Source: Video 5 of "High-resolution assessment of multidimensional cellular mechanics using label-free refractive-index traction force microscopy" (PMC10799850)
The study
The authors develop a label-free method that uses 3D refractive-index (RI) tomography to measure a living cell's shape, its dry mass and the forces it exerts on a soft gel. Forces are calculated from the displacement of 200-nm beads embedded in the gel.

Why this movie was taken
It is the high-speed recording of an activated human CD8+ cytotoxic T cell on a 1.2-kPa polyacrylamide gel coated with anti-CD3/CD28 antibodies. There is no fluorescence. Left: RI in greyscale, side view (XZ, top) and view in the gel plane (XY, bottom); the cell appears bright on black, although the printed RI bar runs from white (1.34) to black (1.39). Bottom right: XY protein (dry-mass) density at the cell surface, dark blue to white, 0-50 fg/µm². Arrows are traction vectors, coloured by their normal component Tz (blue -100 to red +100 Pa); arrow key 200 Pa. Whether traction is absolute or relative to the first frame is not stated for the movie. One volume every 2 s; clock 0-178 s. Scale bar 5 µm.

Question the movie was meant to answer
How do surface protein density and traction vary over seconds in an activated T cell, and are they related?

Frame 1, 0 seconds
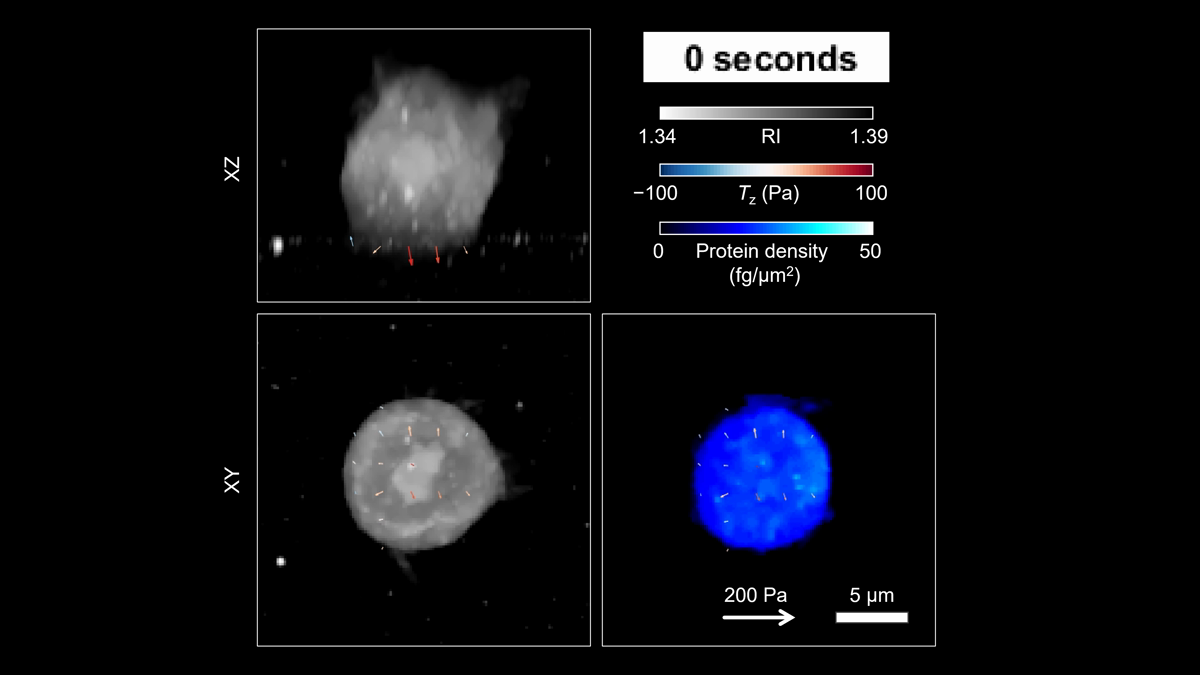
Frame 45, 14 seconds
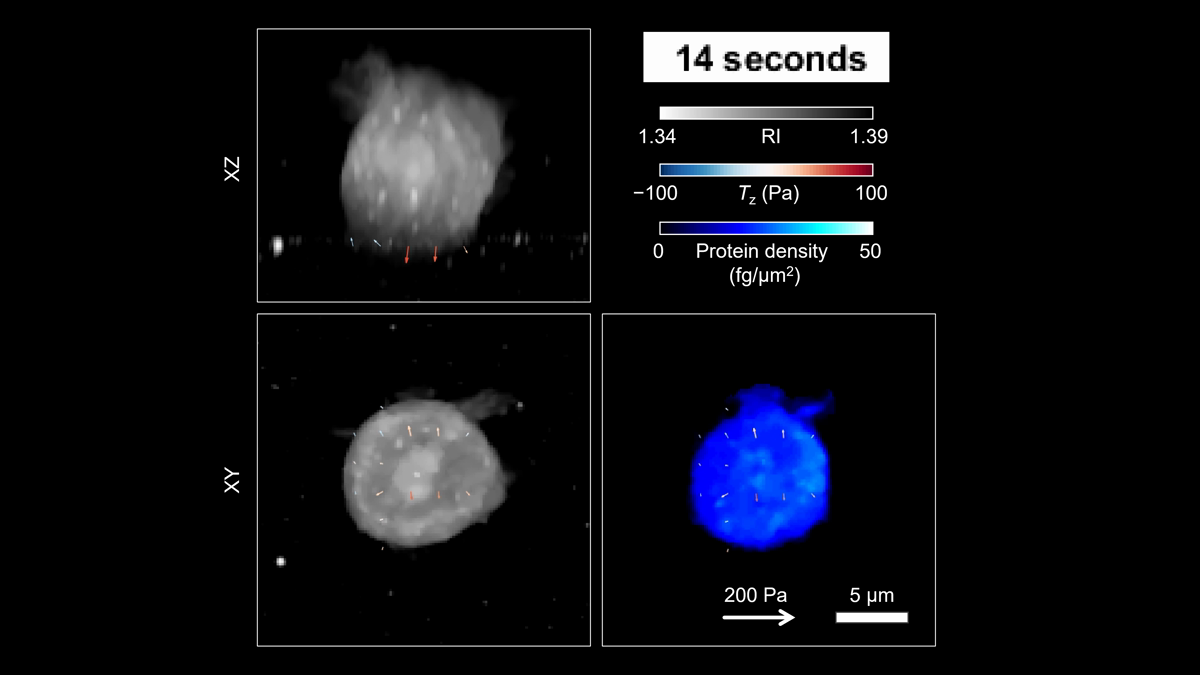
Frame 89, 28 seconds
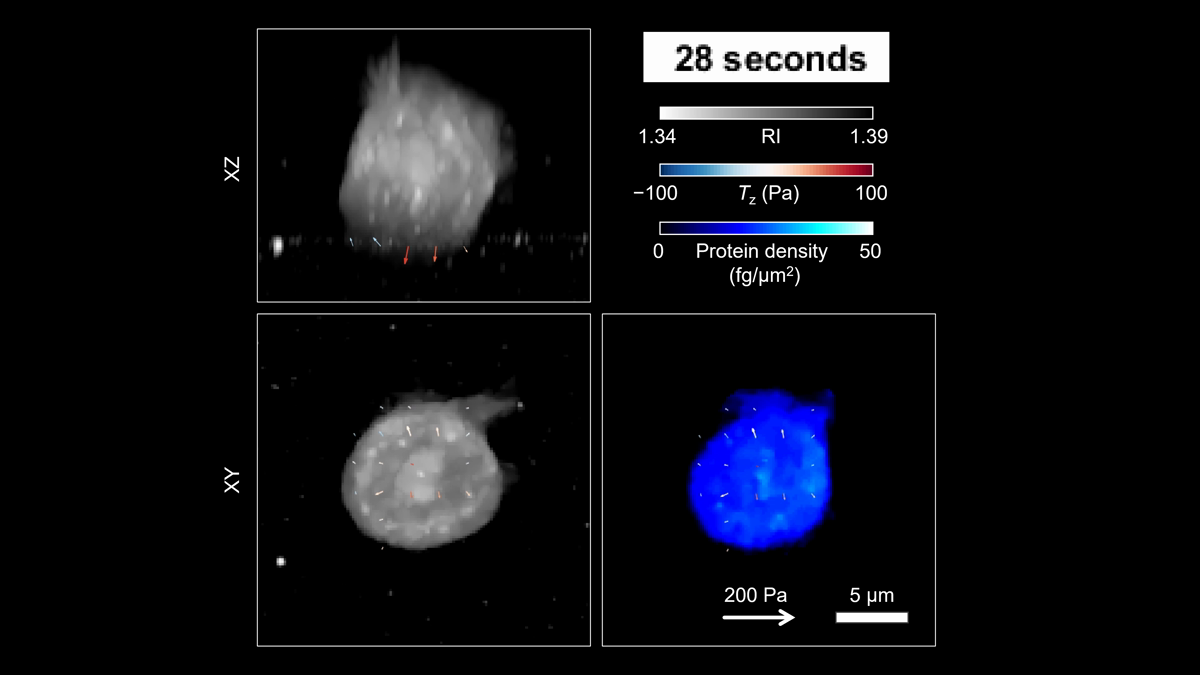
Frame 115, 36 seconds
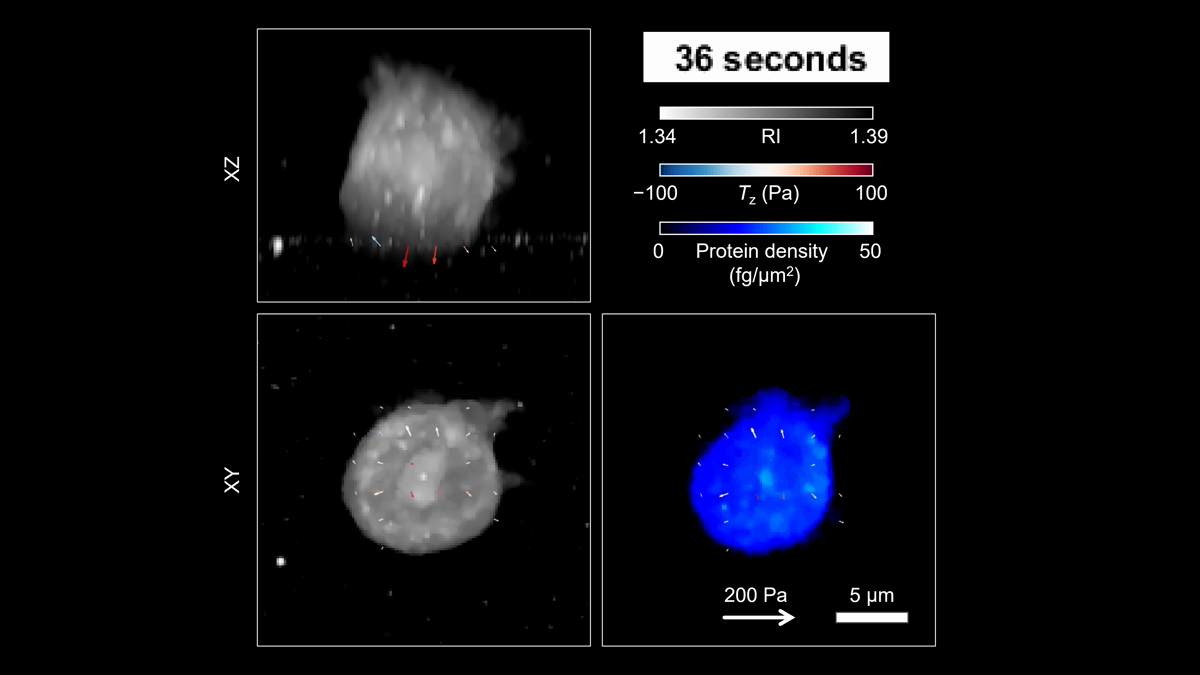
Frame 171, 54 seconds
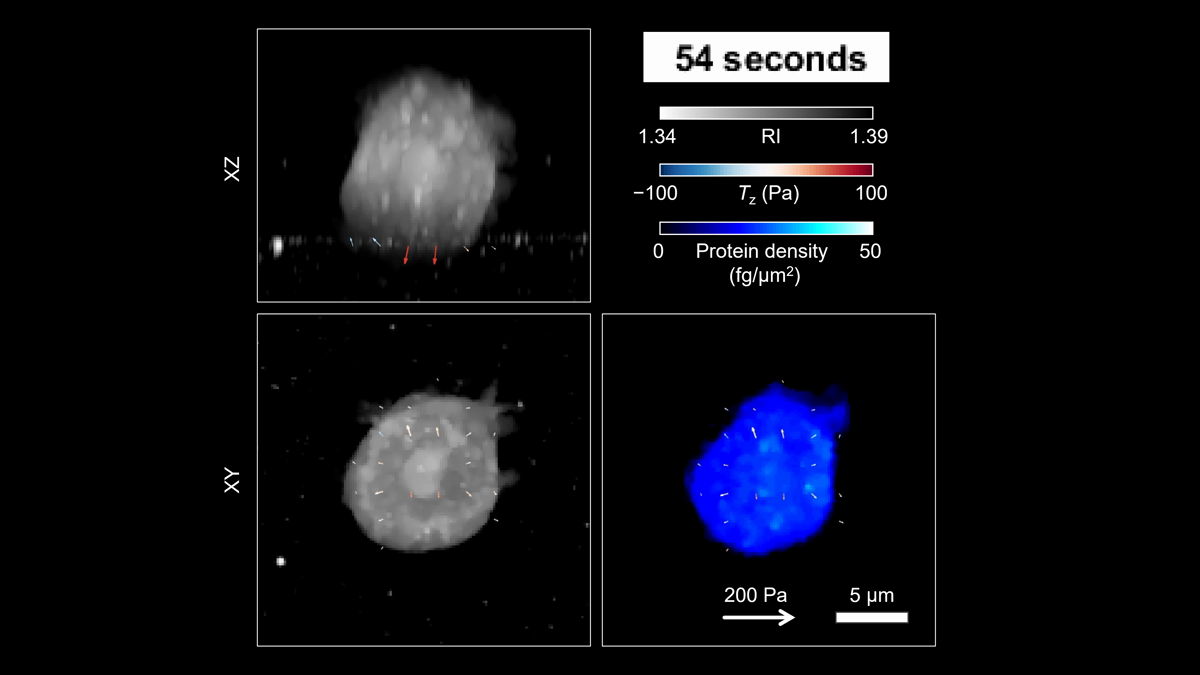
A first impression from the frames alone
In-plane traction keeps one stable pole even when the protrusions there withdraw. Seen: the two longest in-plane vectors stay at the same end throughout and point outward, toward the border that carries most of the low protein-poor veils. They persist at about 116-150 s, when the veils have largely shrunk and the base is round. Inference: the mechanical polarity of the contact lasts longer than individual ruffles, so the ruffles may be a consequence of that polarity rather than the source of the traction. This is a separate axis from the central push and the lifted rim described in the notes.

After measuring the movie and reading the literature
T cell's lopsided push outlasts its membrane ruffles
In the one activated T cell filmed at high speed, the strongest sideways push on the gel stayed at one spot for three minutes and did not weaken when the thin ruffles on that side shrank once, but a fixed measurement offset cannot be ruled out and any link to ruffle formation is untested.

The tests that would settle this cannot be run on the movie: a detachment reference, a cell-free gel, unthresholded fields, and many cells. What follows is one cell and one veil retraction.

An activated killer T cell on soft gel presses down and spreads outward. In this recording the outward push is lopsided. One node near the top of the contact carries the longest in-plane vector in 87 of 90 volumes (85-87 over five thresholds), and the top pair points outward at 102 ± 6 degrees. A stuck bead moves about 0.3 px.

The central observation survives in narrower form. By 116-150 s the low-density border on that side has fallen from 11.6 to 5.0 µm2 (40-73% over six segmentations), while the pole is at 28.6 Pa, above its early 23 Pa. With slow trends removed, veil area and pole strength show no link (r = 0.02).

Several results go against the first reader. The pair are the top two in only 65 of 90 volumes and in 7 of 29 volumes of the first 58 s, so the asymmetry develops. The pole rises by about a third, and the lower vectors fall late by an amount that depends on threshold. All sides push outward. The upper-right veil is roughly 50 degrees off the arrows by eye, and some veil excess may remain at 116-150 s.

Polarity causing the ruffles is untested. About 89% of vector power is static on a 2-µm grid, the correlation window is 11.7 µm, and the cell drifts less than one grid step, so a fixed offset may supply part of the pole. The live rise and fall argue that not all is offset. An off-centre symmetric push does not reproduce the pole, though that model fits poorly.

In Video 4 the activated cell keeps a strong side in 9 of 9 analysis settings and the resting cell in 0 of 9. That makes 2 of 2 activated cells, but the second shows a bias over the whole hour that an offset could also give, and its veils were not compared.

The paper calls the activated cell radially symmetric and plots only change from the first volume for this recording (Fig. 5d). The pole's size is ordinary (Supplementary Fig. 5). The nearest paper opened, PMC7049817, already shows synaptic actin foci with traction outliving edge fluctuations. What is left is a modest case of a known kind.

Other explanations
1. Static gel or reference offset added to a symmetric live field (about 0.3). For: 89% static power, one fixed lattice node, body drift about 0.5 µm below the 2-µm pitch, no T-cell zero-force reference in the text read, and an hour-long one-sided bias in Video 4. Against: the pole rises by about a third and the lower vectors fall, so part is live; the bead does not drift; the resting cell shows no lasting side.
2. Sampling and inversion as main cause (about 0.15, likely contributory). For: the fitted centre lies about 11 px (0.8 µm) above the body centre; coarse grid and total-variation smoothing. Against: the offset model leaves half the pole unexplained, but that model fits poorly.
3. Veils generate the traction (under 0.05). For: rough alignment early. Against: no weakening at 116-150 s and no detrended link. The raw lagged correlations (to -0.88, pole paired with veil 30 s later) come from two slow trends and prove no order.
4. Stable polarity causes the ruffles (about 0.05 as shown; untested). The pole strengthens only after veils are near their maximum, and the upper-right RI veil is off-axis, which speaks against it.

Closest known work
Nearest opened: PMC7049817 (Kumari 2020, passages). Same: T-cell synapse traction, and force-bearing actin foci outliving lamellar fluctuations (half-life about 3 times longer). Different: contractile in-plane tension on anti-CD3/ICAM1. Left as new: only that one outward traction maximum did not weaken during one veil retraction in one CTL. PMC10799850 (source, opened): same field, called radially symmetric; persistence not reported. PMC8966475 (passages): CTL 2D traction and lamellipodial protrusion-retraction; no pole persistence in the passages. PMC13614940 (passages): actin conformation precedes CTL force; inward-directed force ring. PMC8041833 (passages): fast traction imaging of RBL mast cells, general contraction. PMC3091878 (abstract only): force generation on TCR engagement. PMC8942371 (abstract only): protrusion/retraction, Rho GTPases and traction.

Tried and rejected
Raw and lagged veil-pole correlations: two slow trends. Net drawn vector (26 Pa against 260 Pa summed magnitude): not used as a dipole because arrows are thresholded. Offset symmetric push model: insufficient, and a poor fit. Equal-radius sector contrast (25 vs 2 Pa): exaggerated because strong lower nodes fall inside the radius cut. Arrow colour did not give reliable Tz. My earlier wording that the veil excess was gone at 116-150 s was withdrawn after six segmentations. Size of the late fall of the lower vectors: threshold-dependent, only its direction is kept. First Video 4 test could be biased by panel cropping; repeated with the centre of drawn arrows, three thresholds and three arrow numbers. A check failed on a shape error and was rerun as 32.

